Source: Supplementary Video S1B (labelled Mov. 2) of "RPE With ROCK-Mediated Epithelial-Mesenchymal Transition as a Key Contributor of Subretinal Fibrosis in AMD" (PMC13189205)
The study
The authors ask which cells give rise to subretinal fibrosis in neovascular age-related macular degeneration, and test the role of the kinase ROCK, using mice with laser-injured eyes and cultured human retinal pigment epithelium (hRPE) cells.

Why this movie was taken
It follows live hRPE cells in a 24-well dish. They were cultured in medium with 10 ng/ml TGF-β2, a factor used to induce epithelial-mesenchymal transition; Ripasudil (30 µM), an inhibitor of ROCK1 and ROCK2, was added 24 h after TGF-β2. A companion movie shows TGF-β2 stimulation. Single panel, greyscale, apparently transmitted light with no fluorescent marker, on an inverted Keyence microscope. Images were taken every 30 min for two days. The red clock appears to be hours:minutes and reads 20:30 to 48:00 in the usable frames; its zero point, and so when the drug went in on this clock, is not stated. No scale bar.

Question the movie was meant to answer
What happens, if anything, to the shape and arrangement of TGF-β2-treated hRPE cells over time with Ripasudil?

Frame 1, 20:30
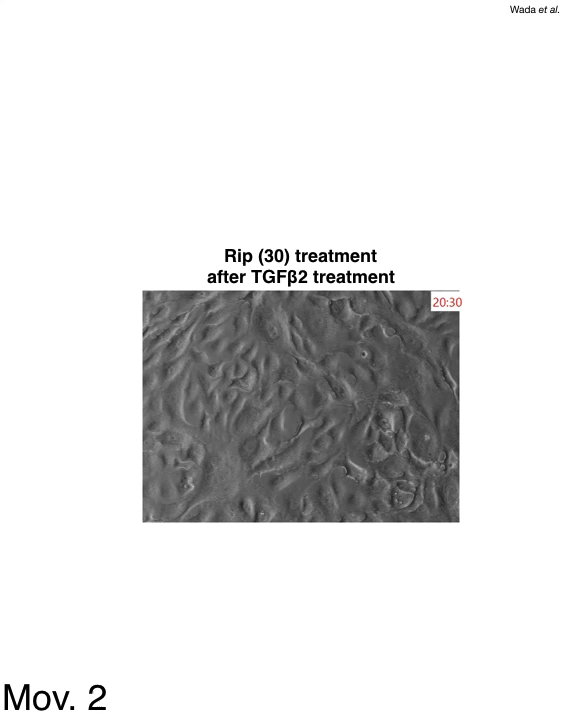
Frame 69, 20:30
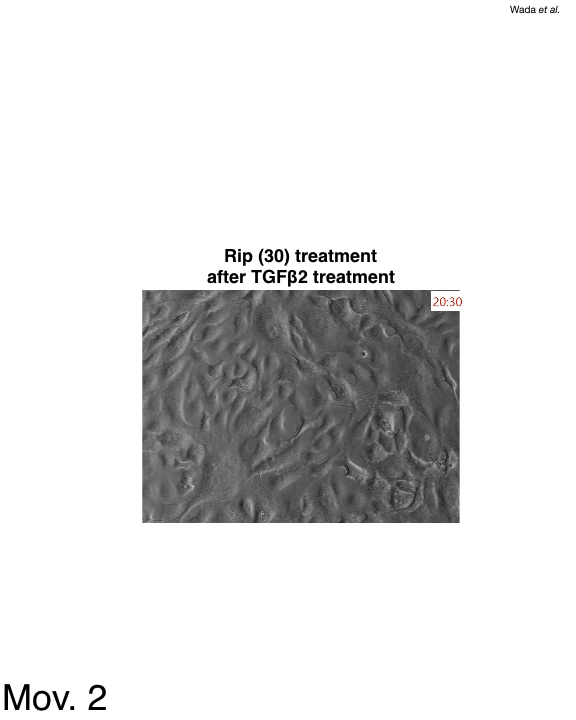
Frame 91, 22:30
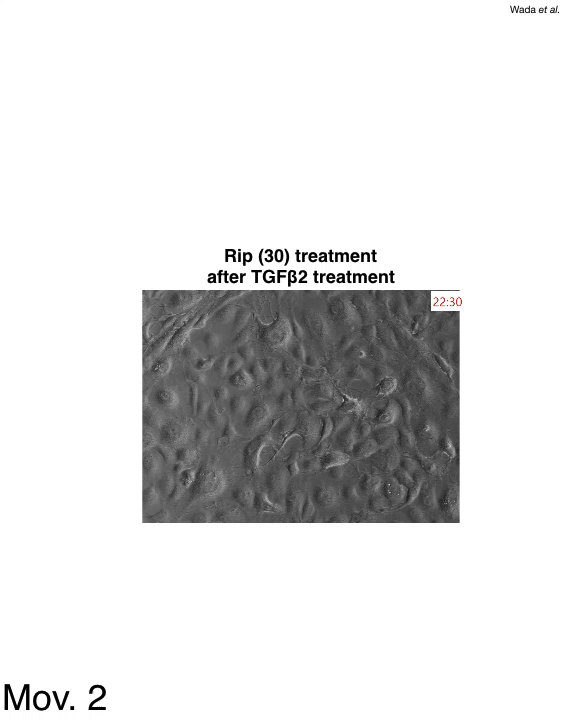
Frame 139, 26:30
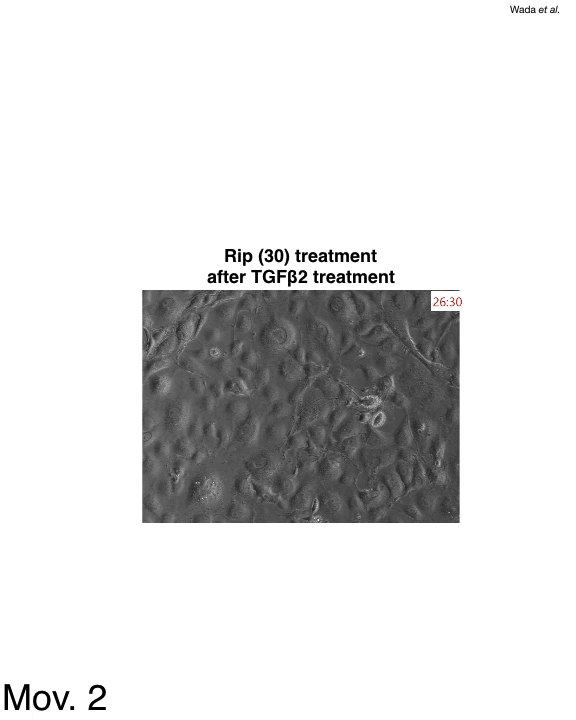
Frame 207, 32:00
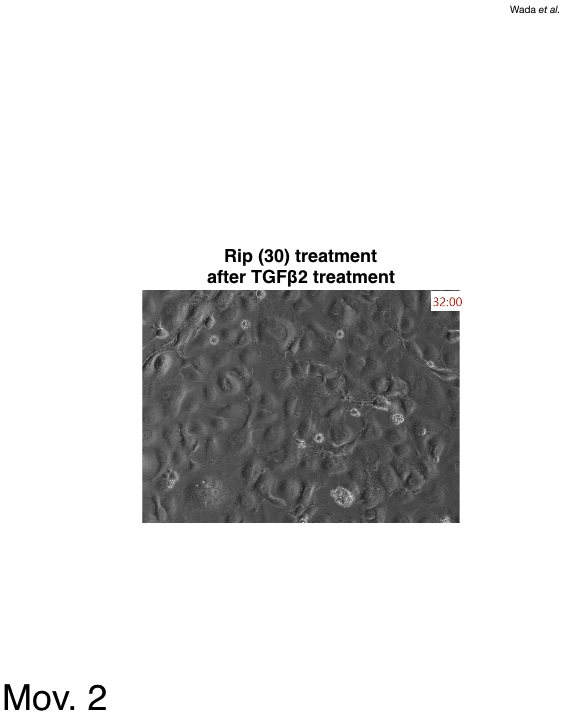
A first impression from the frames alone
Drawn-out streams become separate mounds within one 30-min interval, before the cells broaden. Seen: at 20:00 cells are thin, faint and fanned into streams. At 20:30 the same field shows shorter, higher-relief cell bodies, and by 21:30-22:30 these are broad with separate nuclear bumps. Established: ROCK inhibition lowers myosin light chain phosphorylation within minutes. Inference: the response has two steps. Spindles first recoil or bulge as tension falls, and cells then spread at their edges. Simple relaxation would be expected to flatten cells, so the early rise in relief is unexplained. It could reflect nuclei released from compression by stress fibres. The dish was probably handled at this time, so fresh medium or altered optics could contribute.

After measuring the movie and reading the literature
Cells look bumpier soon after the drug
Around the time a drug that blocks cell contraction was probably added, flat stretched eye-pigment cells looked much bumpier within an hour, but the dish was disturbed at the same moment, there is no control, and such drugs are already known to round cells and let nuclei stand taller.

TGF-β2 drives retinal pigment epithelial cells into flat, drawn-out shapes held under tension by actin and myosin. What happens first when the ROCK inhibitor Ripasudil is added? The first reader saw streams become separate raised mounds between 20:00 and 20:30, and found the rise surprising.

What cannot be tested comes first. There is one field, no vehicle movie and no height measurement. The companion movie shows only the period before 20:30. The drug time on this clock is not stated.

The cut is also treacherous. The 20:00 image is displaced by about 80 pixels from 19:30, the field moves back by about 70 at 20:30, and brightness jumps 12% at 20:00. The dish was probably handled before 20:00, so that image is not a clean baseline.

After following the same places, a rise in relief remains: 54 of 55 windows rose at 20:00→20:30 (median 1.67), against 30 of 55 in the earlier undisturbed pair (1.02). At sites chosen at 19:30, 31 of 31 rose. 

Several results count against reading this purely as cell shape. The rise is nearly uniform across the field, 1.56 to 1.66 times, and reaches the finest texture, as an optical change would. One debris dot changed from crescent to ring and its centre deepened. On the other side, peak contrast of two debris objects did not rise between 20:00 and 21:00, though one was lost by the tight search at 20:30.

The shortening was not confirmed. At equal area, bump number, length and elongation hardly changed, or moved in opposite directions for bright and dark bumps; a fixed threshold gave more pieces. Local alignment stayed at 0.51 to 0.50, then fell to 0.44 by 21:00. Bump elongation fell later, unevenly. The order "relief first, loss of alignment later" is therefore partly supported; edge spreading was not measured.

The likeliest reading, at about 65%, is release of tension: cell bodies recoil and nuclei freed from overlying actin bulge, with optics enlarging the step. This is inference. It would not be surprising. Ripasudil rounds trabecular meshwork cells by 60 minutes, with actin bundles lost from 30 minutes, and a ROCK inhibitor raises nuclear height. Altered optics (25%) and handling or fresh medium (10%) remain open.

The paper reports the return towards an epithelial shape, with end-point images and later ZO-1 staining, but not this early step. Its supplement adds migration and proliferation. I score it as a probable new case of a known effect, of low interest, with a warning against using 20:00 as a baseline.

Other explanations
1) Optical change from handling (meniscus, lid, illumination angle, focus; the most focused images were selected), about 25% as main cause. For: near-uniform gain 1.56-1.66 across percentiles, fine texture up 1.38, field displaced by about 80 px and back by about 70 px, grey mean +12%, dot crescent→ring with deeper centre. Against: debris peaks do not rise by 21:00 (2 of 2); simple gain does not reproduce the fixed-threshold fragmentation; alignment then falls.
2) Medium exchange, cooling or shear, about 10%. For: no vehicle control; slight mounding at 20:00. Against: relief persists for 28 h.
3) Display gain alone: disfavoured by debris peaks and absence of clipping, not fully excluded.
4) Comparison of different cells because of the field jump: contributed to the first impression, but followed windows still rise.

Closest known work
Nearest: PMC4725980 (opened passages). Ripasudil 1-10 µM makes monkey trabecular meshwork cells retract and round at 60 min, actin bundles lost at 30-60 min, recovery 2 h after removal. Same drug, same early time; differs in cell type, semiconfluence, dose, and no height measure. 
PMC6726894 (opened passages): Y-27632 and blebbistatin increase nuclear height; the paper ties this to loss of perinuclear actin for blebbistatin. Same proposed mechanism, other cells, fixed. 
PMC5974301 (opened): loss of the actin cap raises nuclei. PMC3767655 (opened): Y-27632 changes HeLa shape by 30 min, reversibly. PMC2806300 (opened): ROCK inhibitor alone did not reverse TGF-β1 stress fibres in renal cells; combination with a receptor inhibitor did. PMC12178431 (opened): ripasudil suppresses RPE EMT; no early shape course in passages seen. PMC7683314 (opened): transient Y-27632, RPE morphology unchanged after recovery. 
Left as new: only the cell type (TGF-β2-treated crowded human RPE) and a possible relief-then-alignment order.

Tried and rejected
Raw frame comparison (field displaced). First template matching gave spurious zero shifts from panel borders; replaced by bordered cross-correlation. Mound shortening within 20:00→20:30 (two segmentations disagree; alignment flat). My first draft said debris contrast was constant and omitted the uniformity of the rise and the fine-texture rise; rechecking shows the dot's centre deepened and its SD rose 12%, and the tight search lost the speck at 20:30, so the claim was narrowed and the probability lowered. A first crop of Fig. 5B missed the panel labels, repeated in a check.

